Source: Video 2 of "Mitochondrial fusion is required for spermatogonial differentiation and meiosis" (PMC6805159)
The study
The authors delete the mitochondrial fusion genes Mfn1, Mfn2 or both from the male germline of mice with Stra8-Cre, and examine germ cells and sperm at all stages to test what mitochondrial fusion does there.

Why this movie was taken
It is one of three sperm motility movies (control, Mfn1 mutant, Mfn2 mutant); this one is the Mfn1 mutant (S8::Mfn1). Epididymides from adult mice (postnatal day 56) were minced in PBS at 37°C for 20 min so sperm could swim out, and the freshly isolated sperm were imaged in a glass-bottom dish on a confocal microscope. Green is presumably mito-Dendra2, a mitochondrial matrix label switched on by Cre in germ cells; the paper identifies mature sperm by its rod-like signal in the midpiece. It does not say what the rounder green objects are. Single panel; one frame per second for 10 s, each image repeated many times in the file. No printed clock or scale bar.

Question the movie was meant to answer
Do sperm from mice lacking Mfn1 in the germline move, and if so, how many and how?

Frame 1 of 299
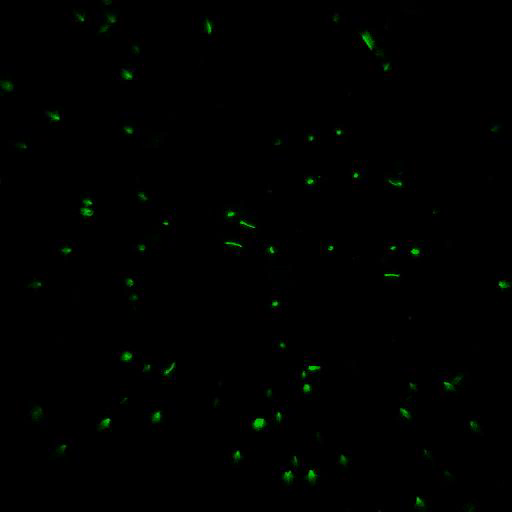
These are germ cells released from a mutant epididymis, seen only through their mitochondria (presumably mito-Dendra2). In a normal mouse sperm, mitochondria coil end to end around the axoneme in the midpiece, behind the head. Dynein motors bend the axoneme using ATP, which comes from midpiece respiration and from glycolysis further down the tail. The head and the rest of the tail carry no label here, so a sperm appears as a short rod.

Mfn1 is an outer-membrane GTPase that tethers and fuses mitochondria. Stra8-Cre acts around the start of germ-cell differentiation, so these cells probably passed through meiosis and spermiogenesis without it, though Mfn2 remains. The test is whether the sperm that still form can swim.

Only a handful of slender rods, straight or gently curved, look like clear midpieces, so some cells have built a sheath. They are far outnumbered by compact, rounded bodies, which could be immature germ cells shed from the testis, degenerating cells, shed cytoplasm, or midpieces seen end-on or out of focus. If many are shed cells, sperm production is failing upstream of motility. One still cannot show swimming; at one image per second, displacement should be visible, but individual tail beats will not be resolved.

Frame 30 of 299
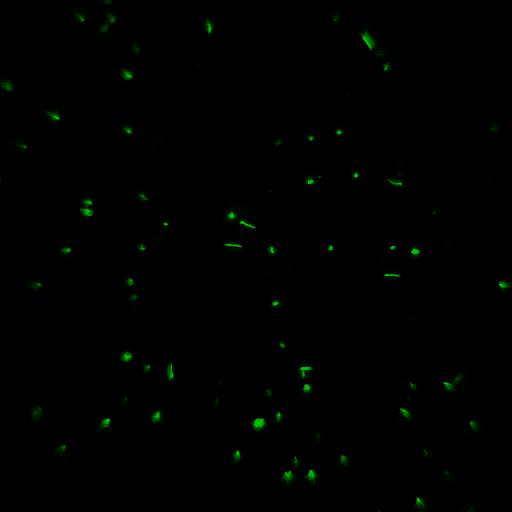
A few mutant cells are moving under their own power, so at least some axonemes assembled without Mfn1 still seem able to bend. This interval probably spans a single one-second step. One midpiece in the lower part of the field swings from oblique and curved to nearly upright while staying in place. That turn is too large for Brownian motion of a body this long, and suggests a beating tail on a sperm held at one point, perhaps by its head. Another slides along its own axis by more than half its visible length, while the round body beside it stays put, which argues against bulk flow. A third straightens with almost no displacement, as if flexing without progress.

Other rods barely change. Most compact bodies also hold position, which fits cells or debris without working tails, but settled or stuck sperm seen end-on would look similar. One step cannot separate sustained swimming from in-place beating, since the beat is undersampled.

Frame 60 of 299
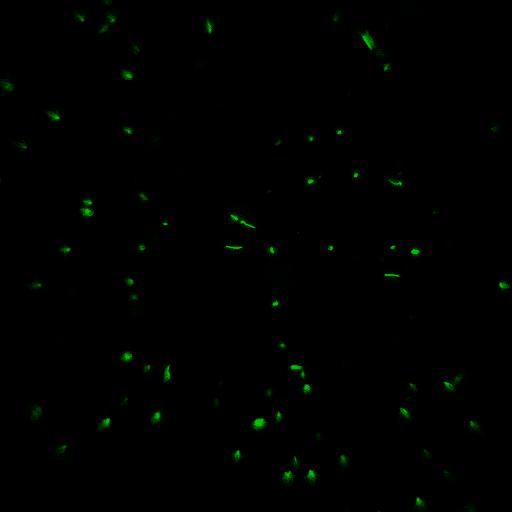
At least one compact body is probably a sperm midpiece seen nearly end-on. The round body beside an oblique midpiece opens into a short rod and shifts a few micrometres, while its neighbour barely moves. Beating of an unlabelled tail could have tipped its mitochondrial sheath into the focal plane, so compact shape alone, as the first note allowed, cannot identify shed or degenerating cells.

Progress remains limited to one cell. In the lower part of the field, one midpiece shifts lengthwise by about three-quarters of its own visible length past a small body that stays put, again arguing against flow. If the longest rods are normal mouse midpieces (about 20 µm), that is about 11 µm in this probable one-second step, slow beside typical progressive mouse sperm. The midpiece near the centre reverses its curvature: the end that first pointed one way now turns the other way, with almost no travel. A bend that changes sides is what alternating dynein activity on opposite sides of an axoneme produces, and a passively pivoting rod would not do it. The upright midpiece changes shape around the same spot, as a held cell would. Most other bodies keep their positions.

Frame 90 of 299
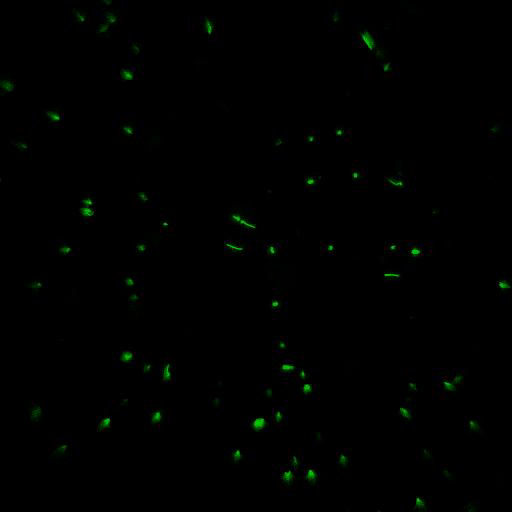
One Mfn1-deficient sperm now appears to be swimming steadily. Probably the same midpiece that shifted in the last interval, it slides on along its own axis by about two-thirds of its visible length, leaving behind two small bodies that hold position. Repeated travel along the long axis favours a working flagellum over a single jerk or drift. Using the earlier assumed scale, it covers about 9 µm in this probable one-second step, so progress remains slow. PBS may contribute, since it normally lacks the bicarbonate that stimulates beating (PMC2991337) and any fuel; in nutrient-free medium mouse sperm stop within 30–40 min (PMC10466171). But control sperm isolated the same way mostly change position from one second to the next, so PBS alone does not explain how little moves here.

The arced midpiece near the centre tilts without travelling, probably because a beating tail is pivoting a held cell. The short rod next to the oblique midpiece shifts slightly until the two almost meet end to end. The upright midpiece and most compact bodies barely change, so progressive swimming remains rare.

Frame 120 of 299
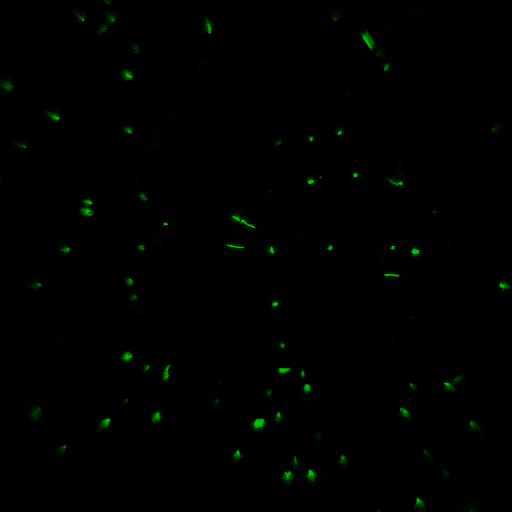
The one Mfn1-deficient sperm that was making headway slows and veers, so "swimming steadily" in the last note was too strong. Its midpiece moves by only about a third of its visible length, roughly 5 µm on the assumed scale, and obliquely rather than along its axis, while nearby bodies hold position. Its tail may be beating weakly or unevenly, or the cell may be turning or brushing the glass. Its squared-off edge could come from movement during the scan or from compression, so its shape says little.

The midpiece near the centre, which had arced and tilted, now straightens and swings flatter without travelling. Shape changes over successive images favour a continuing beat in a held cell over one passive bend. The oblique midpiece beside the short rod also bends slightly, perhaps from its own flagellum. Most other bodies stay put, so activity remains rare, and activity does not reliably become progress.

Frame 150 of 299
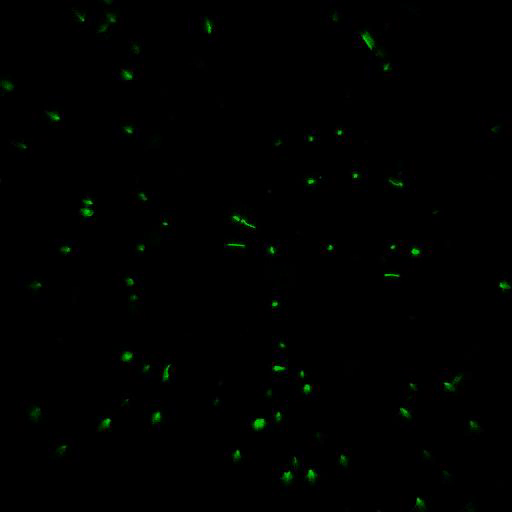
The one travelling Mfn1-deficient sperm keeps moving but stays slow. Its midpiece advances by a little under half its visible length, mostly along its own axis, or roughly 6 µm in this probable one-second step on the assumed scale. Bodies on either side hold position, so its own flagellum is still the likeliest driver. The veer in the last interval was therefore not the start of a stop. Whether the beat is weak, or strong but poorly converted into progress by drag at the glass, cannot be told from midpiece position alone.

The midpiece near the centre tilts a few degrees further in the same direction and loses the shallow bow it had kept since the third image, so it now lies nearly straight, again with almost no travel. The tilt alone could be a slow pivot about an attachment. The change of curvature could not, so a bending axoneme in a held cell remains the better reading. The oblique midpiece, the short rod beside it and nearly all other bodies stay put. Activity remains confined to a few cells.

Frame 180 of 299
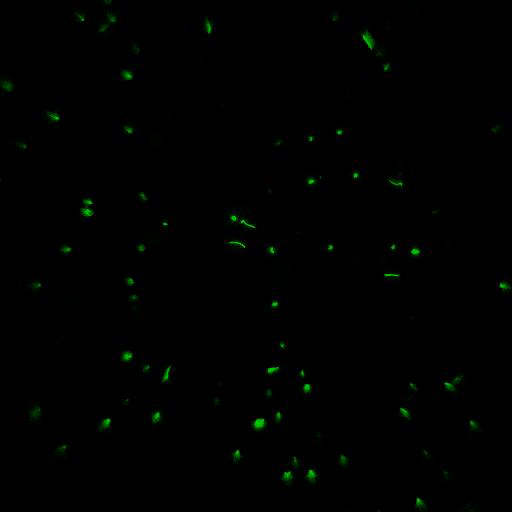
At least one held Mfn1-deficient sperm is bending its midpiece to both sides. The midpiece near the centre, nearly straight one image ago, is now strongly arced, with one end curved over by about 40° and hardly any travel. This arc is opposite to the one it held two and three images ago. A bend that passes through straight and comes out on the other side fits alternating dynein activity along the axoneme and is hard to get from a stiff rod turning about an attachment. The beat rate remains unknown at this sampling.

Next to the oblique midpiece, the short rod shrinks back to a round spot and pulls slightly away. It was round before it opened out, so its mitochondrial sheath is probably tipping in and out of the focal plane, which strengthens the case that this compact body is a sperm.

The travelling sperm tilts modestly and advances about half its visible length, roughly 7 µm on the assumed scale, near its new axis. It is still self-propelled but slow. The upright midpiece leans about 8° back toward its original slant, and most compact bodies stay put.

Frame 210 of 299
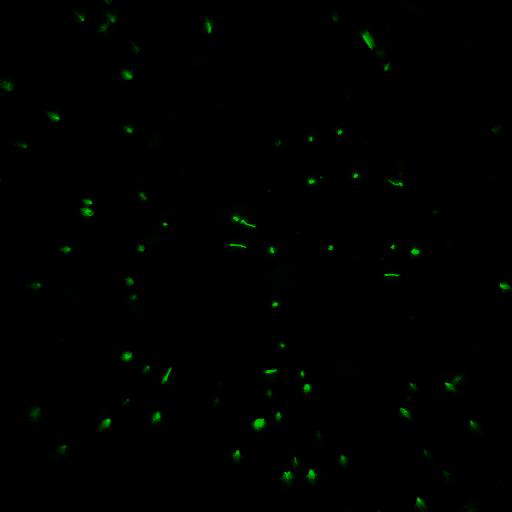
The held Mfn1-deficient sperm are still moving in place, while the only traveller has almost stopped making progress. Its midpiece shifts by about a fifth of its length, roughly 3 µm on the assumed scale, and part of that may be a change in outline, since it now looks longer and slimmer, probably lying flatter in the focal plane. Its steps have shrunk unevenly since the early images, which could reflect drag at the glass, waning ATP in PBS or an irregular beat. One cell cannot separate these.

The midpiece near the centre relaxes to less than half of its previous arc but stays curved to the same side, so this bend is not yet finished. The upright midpiece straightens and leans about 10° further back toward the slant it had at the start. This is a smooth turn in one direction, which could be a slow pivot about an attachment as easily as part of a beat, unlike its first quick swing. Beside the oblique midpiece, the round spot elongates slightly again, as expected if a sperm is tipping repeatedly rather than drifting out of focus once. Most compact bodies stay put, so bending seems to persist in a few cells with little net travel.

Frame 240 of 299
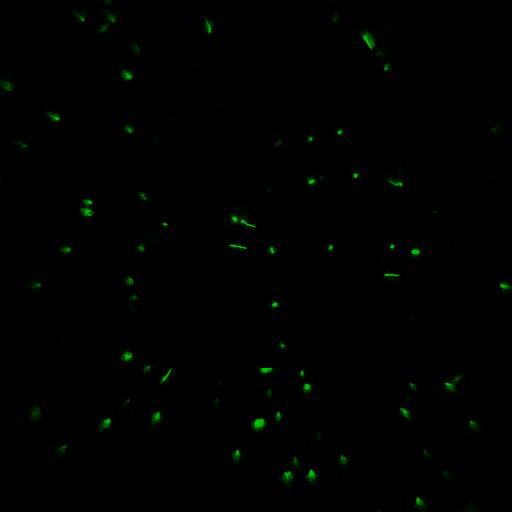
The travelling Mfn1-deficient sperm has not stalled, as the last note implied. Its midpiece moves on by about a third of its visible length, some 5 µm on the assumed scale, while the small bodies around it hold position. A slow, uneven flagellar drive fits this better than a steady loss of power. The midpiece also looks shorter and thicker again, so the slim outline one image ago was probably a passing tilt or roll, although the flat edge is likely a scan or compression effect.

The held midpiece near the centre loses most of its remaining curve without travelling, completing the straightening already under way rather than starting a new bend. The upright midpiece, no longer upright, leans back by another 9° or so around nearly the same spot. Its turn has now continued in one direction over several images, so it shows slow turning of a held cell rather than a resolved beat. The body beside the oblique midpiece rounds up once more, supporting repeated tipping of a sperm. The other labelled bodies, several dozen, barely move, so movement remains confined to a few cells and net progress to one.

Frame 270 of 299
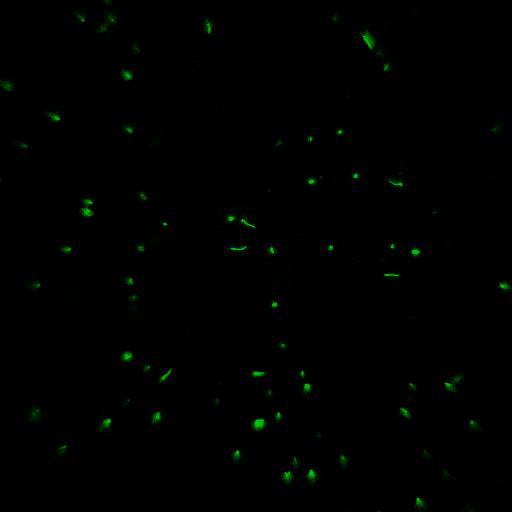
The travelling Mfn1-deficient sperm picks up speed again, making its largest advance in several images. Its midpiece moves about two-thirds of its visible length, roughly 9–10 µm on the assumed scale, mainly along its axis with some sideways drift, while the bodies around it hold position. This rebound argues against steady ATP depletion as the cause of the earlier small steps. An irregular beat or intermittent drag at the glass fits better, though sampling once per second could also catch different phases of a regular beat.

The held midpiece near the centre bends again, from nearly straight to an arc with one end turned up, opposite to the bend it made three images ago. Its axoneme is therefore still bending to alternate sides without carrying the cell forward. The midpiece that had swung upright at the start leans back a few more degrees and regains its original slant. The round body beside the oblique midpiece moves away by several micrometres but stays round, as a tethered sperm swinging end-on might. Nearly all other bodies stay put.

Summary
A mouse sperm swims when axonemal dyneins use ATP to bend the tail, which mitochondria in the midpiece sheath help supply. These germ cells probably matured without Mfn1, yet some built rod-like midpieces and could still bend.

Over about 9 s (frames 1–270), one sperm advanced about 3 clear midpiece lengths past stationary bodies. If a midpiece is 20 µm, that is about 60 µm, or 7 µm/s. Its drive was uneven: about 19 µm in the first 2 s, smaller steps later with a low of about 3 µm at 6–7 s, then a larger step by 9 s. The rebound argues against simple ATP run-down.

The midpiece near the centre bent to one side at 0 s, to the other by 2 s, back to the first side most strongly at 6 s, and over again by 9 s, while creeping less than half its length. Such alternation is the best evidence here for an actively bending axoneme. The obliquely lying midpiece in the lower field swung upright by about 45° within one second, then turned smoothly back to its original slant by 9 s. The quick swing suggests a beating tail; the slow return could be a pivot about an attachment. Most other bodies barely moved.

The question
Some Mfn1-deficient sperm move, but very few, and only one makes progress. About four of roughly 60 labelled bodies move clearly: the traveller, two midpieces that bend or turn in place, and a body beside the oblique midpiece that shifts and changes outline. The oblique midpiece itself bends only slightly. For scale, one mouse study discards tracks slower than 20 µm/s as drifting or immotile (PMC9737050); this traveller would fall below that.

The control movie looks very different. Only about a fifth of its labelled outlines still overlap their old position after 1 s, and 2% after 9 s, without bulk flow; here about 97% and 93% do. Control images also hold about 35–50 clear rods each, against about 5 here. In the Mfn2 mutant movie about 15–20 rods are seen and about a third of outlines keep their place for 9 s, so the Mfn1 mutant is the most severe in these fields. PBS alone cannot explain this, since all were prepared alike.

This is still not a motility percentage. Many compact bodies may be shed cells, debris or sperm seen end-on, and near the field edges their slanted outlines point toward the field centre, as optical smear would make them, so that slant is not anatomy. The overlap measure misses in-place flexing. One image per second cannot give beat frequency, and one field per genotype does not show how mice vary.

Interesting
1. The traveller's overall track is nearly straight (net distance about 95% of path) while single steps veer by up to about 40° and vary fourfold in size. Steering may be intact while thrust or glass drag fluctuates. The pattern is clear, the cause uncertain. Fast imaging of the whole tail, away from glass and with pyruvate or glucose added, would separate beat, drag and fuel. Fuel is worth testing because mouse sperm in nutrient-free medium stop within 30–40 min but recover when fed (PMC10466171).

2. Two well-formed midpieces, a straight one and a hooked one in the right half, do not change over 9 s, whereas nearly all control sperm do. A sheath may therefore be insufficient for movement, although the cells could be dead or stuck. I am confident they are still, but not why. Viability and membrane-potential dyes, or demembranated sperm reactivated with ATP, would test energy supply against axoneme failure.

3. Deleting Mfn1, Mfn2 or both only in haploid germ cells leaves spermatogenesis and fertility normal in other work (PMC8707932). If the scarcity of rods here is typical, the need for Mfn1 probably lies earlier, before or during meiosis, with poor sperm as a late result. That is inference. Counting rods and motility side by side after early and late Cre deletion would test it.

